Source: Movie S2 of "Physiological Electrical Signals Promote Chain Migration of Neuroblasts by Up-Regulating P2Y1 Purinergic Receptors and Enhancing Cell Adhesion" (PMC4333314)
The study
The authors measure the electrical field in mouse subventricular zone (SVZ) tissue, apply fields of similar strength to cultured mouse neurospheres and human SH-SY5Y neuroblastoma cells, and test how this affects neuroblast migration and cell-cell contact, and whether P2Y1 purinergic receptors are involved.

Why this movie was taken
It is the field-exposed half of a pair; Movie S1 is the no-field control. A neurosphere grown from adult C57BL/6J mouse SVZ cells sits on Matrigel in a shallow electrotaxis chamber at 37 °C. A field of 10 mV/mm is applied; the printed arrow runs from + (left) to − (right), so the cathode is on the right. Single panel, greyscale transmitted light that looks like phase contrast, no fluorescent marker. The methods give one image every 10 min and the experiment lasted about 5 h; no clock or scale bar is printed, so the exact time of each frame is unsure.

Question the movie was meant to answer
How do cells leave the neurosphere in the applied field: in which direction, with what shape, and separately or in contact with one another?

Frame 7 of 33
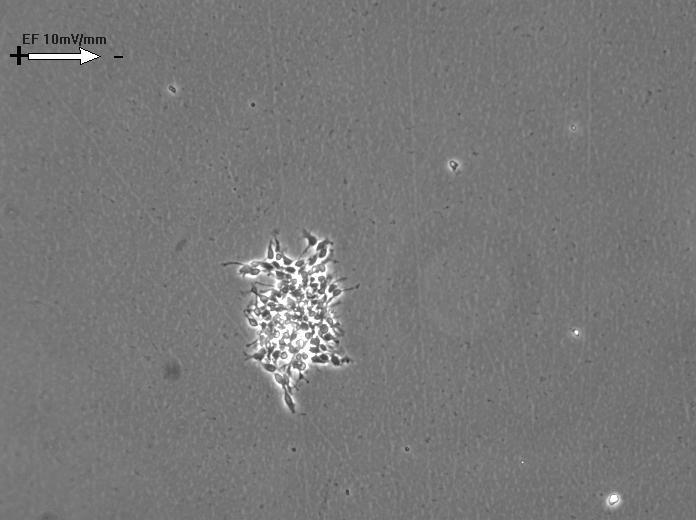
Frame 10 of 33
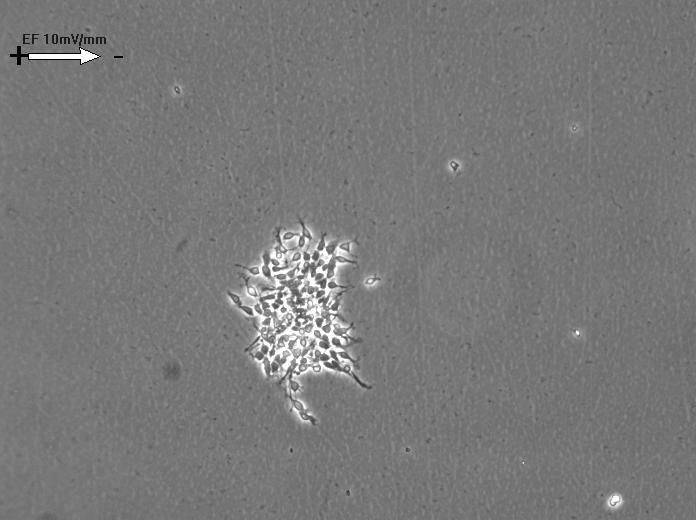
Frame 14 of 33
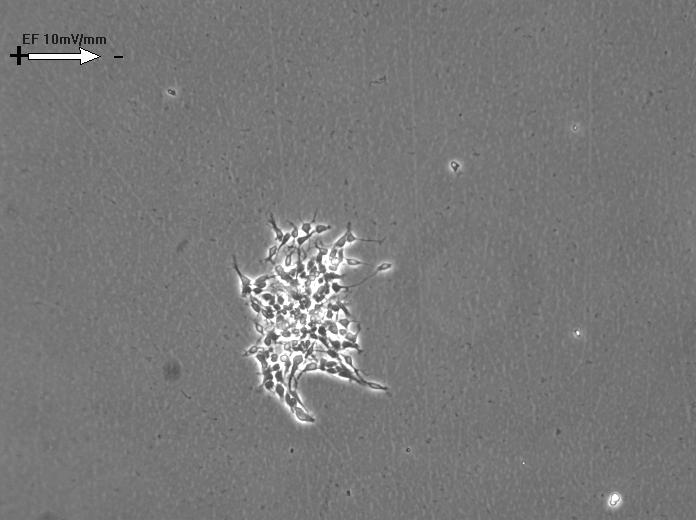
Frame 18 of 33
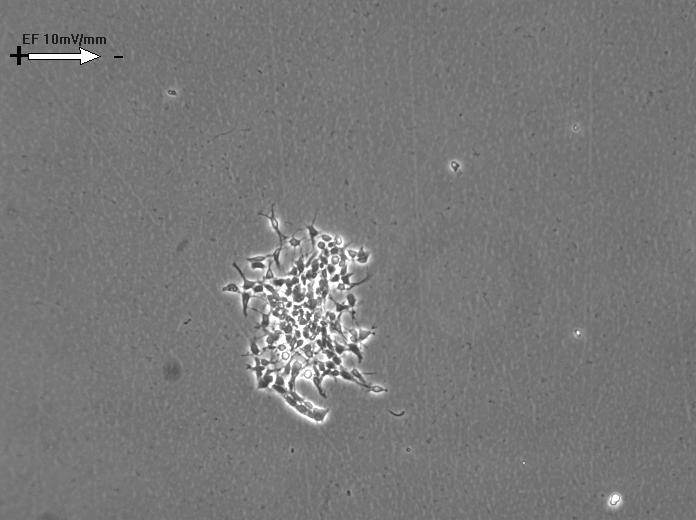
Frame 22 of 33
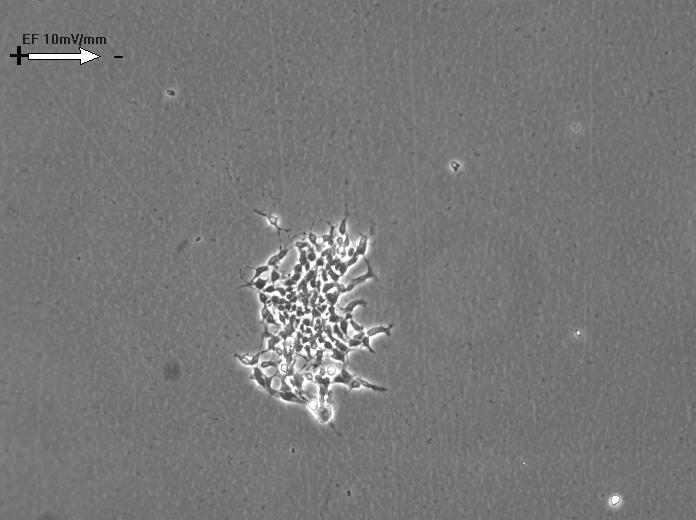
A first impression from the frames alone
The escaped cell reverses at about the time a rim-cell process touches it. Seen: processes from the rim point toward the separated cell from frame 11. The cell keeps moving cathodally to about frame 13. By frame 14 a thin strand from another rim cell touches it and it has begun to go back, and it joins the rim by about frame 16. The strand stays behind as a curved process, so it did not simply reel the cell in. Inference: touch or a short-range signal, possibly extracellular nucleotides, may switch polarity and override the field.

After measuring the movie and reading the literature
A cell that left its cluster returns
One young nerve cell that left its cluster towards the negative electrode slowed down, turned back and rejoined the group, but a neighbour's thin process probably reached it before it turned, and most other touched cells we could follow did not return.

First, what fails: the claim needs touch to come before turning, and touched cells to turn more often than untouched ones. The first cannot be ordered at 10-min intervals, and what evidence there is suggests contact came earlier. The second came out against: of 6 separated cells seen touched or strand-linked in Movies S1, S2 and S6, 2 returned and 4 stayed out. These are counts by eye, too few for a rate.

The event itself is real, in 1 cell. It leaves the upper cathodal flank by frame 10, goes furthest at 13, goes back at 14-15 and is in a rim group at 16. Nearby debris moves no more than about 0.6 px, against 17.7 px in the first step out and 11.9 px in the largest step back.

It does not travel steadily and then flip. Cathodal steps shrink from 17.7 to 8.6, 5.4 and 4.2 px, then become -3.7 and -11.9. An upper rim process ends at its tail in frames 11-12, although the last gap is no darker than background paths (p=0.075-0.19). A strand from a lower rim cell is traceable at 13 and suggestively at 11-12, with frame 14 as positive control; endpoints were picked by eye, the frame-12 path has a break, and the frame-10 test was uninformative. I do not claim a continuous tether. The strand stays behind at frame 16, as the first reader saw, but shortened by about as much as the cell moved at 14-15.

Elsewhere, two cells in S6 (field, P2Y1 knock-down by the paper's account) leave and return; one turns as a rim process arrives, the other with no visible contact. They return with the field, so they do not test override, but they give no support to a P2Y1 requirement. Two other S6 cells stay out, as do two in no-field S1.

The best reading is incomplete detachment or early re-contact with re-adhesion (about 50%, inferred); chance turning, co-attraction and contact-triggered reversal remain. Path, slowing, contact by 14 and return are seen; cause is untested.

Fig. 2, the figure of this experiment, and Fig. 5 were opened; the paper does not describe this return. Cells that leave and return are known from neural crest, and limiting tethers from carcinoma cells. What is left as new is one instance in a field, of modest interest.

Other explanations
(1) Contact or short-range signal flips polarity (the reader's reading), about 12%. For: clear contact and turn fall in the same interval in S2 (f13-f14), and in one S6 cell (x 142.9 at f18-f19, then 149.0, 151.7, 155.2 as a rim process arrives); so 2 of 3 returns. Against: 4 of 6 contacted cells did not return; slowing precedes the turn; contact probably precedes it. In S1 one small cell touched at about f16-f18 gives way for one frame at f19, then goes on out (by eye), and a lower-left cell stays out after its tether lets go at f16. In S6 two lower-left cells stay out to f33, one on a long strand to the rim.
(2) Co-attraction to the cluster without touch, about 13%. For: the first S6 cell, out to x=156.2 at f6 with no visible rim contact, is back at 171.4 by f8; known in neural crest. Against: the S1 and S6 cells that stayed out.
(3) Chance turning or loss of the front, about 25%. For: one cell, weak field, front lost at f12-f13, mixed outcomes elsewhere (2 of 6). Against: it ends exactly at the rim, although the rim is large and close.
Nucleotide/P2Y1 part: untested in S2, with no support from S6, where 2 cells returned although P2Y1 was knocked down by the paper's account; both were on the anodal side, so return was with the field, and knock-down is incomplete.

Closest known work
Nearest: PMC3272547 (opened): neural crest cells that leave their stream always return in vivo (it cites Teddy and Kulesa 2004) and frequently do in vitro, through C3a/C3aR co-attraction. Same: leave and return. Left as new: only that one SVZ-derived cell did it on the cathodal side in a 10 mV/mm field. PMC5862898 (opened): 4T1 carcinoma cells linked by thin tethers that restrict departure; same: strand to a leaving cell; differs: cell type, E-cadherin shown, no field. PMC4333314 (source, opened). PMC13542502 (opened): neuroblast-OPC contacts raise OPC speed, not directionality; no reversal. Abstract openings only: PMC3367809 (modelled chain contacts), PMC12044391 (cell-cell interactions in corneal electrotaxis), PMC2913244 (N-cadherin contact inhibits protrusion at the contact, which predicts movement away).

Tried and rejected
Drift: rejected (bottom-right debris moves on its own after f22, outside the window). Automatic track of the S1 small cell jumped to a neighbour after f15; later positions are from zooms. Ridge test at the f10 gap: uninformative. No micrometre scaling: no scale bar, and Fig. 2a appears to be another sphere. Eight literature searches gave no report of a contact-timed return of a neuroblast in a field. Turning rates with and without contact could not be tested: too few cells.

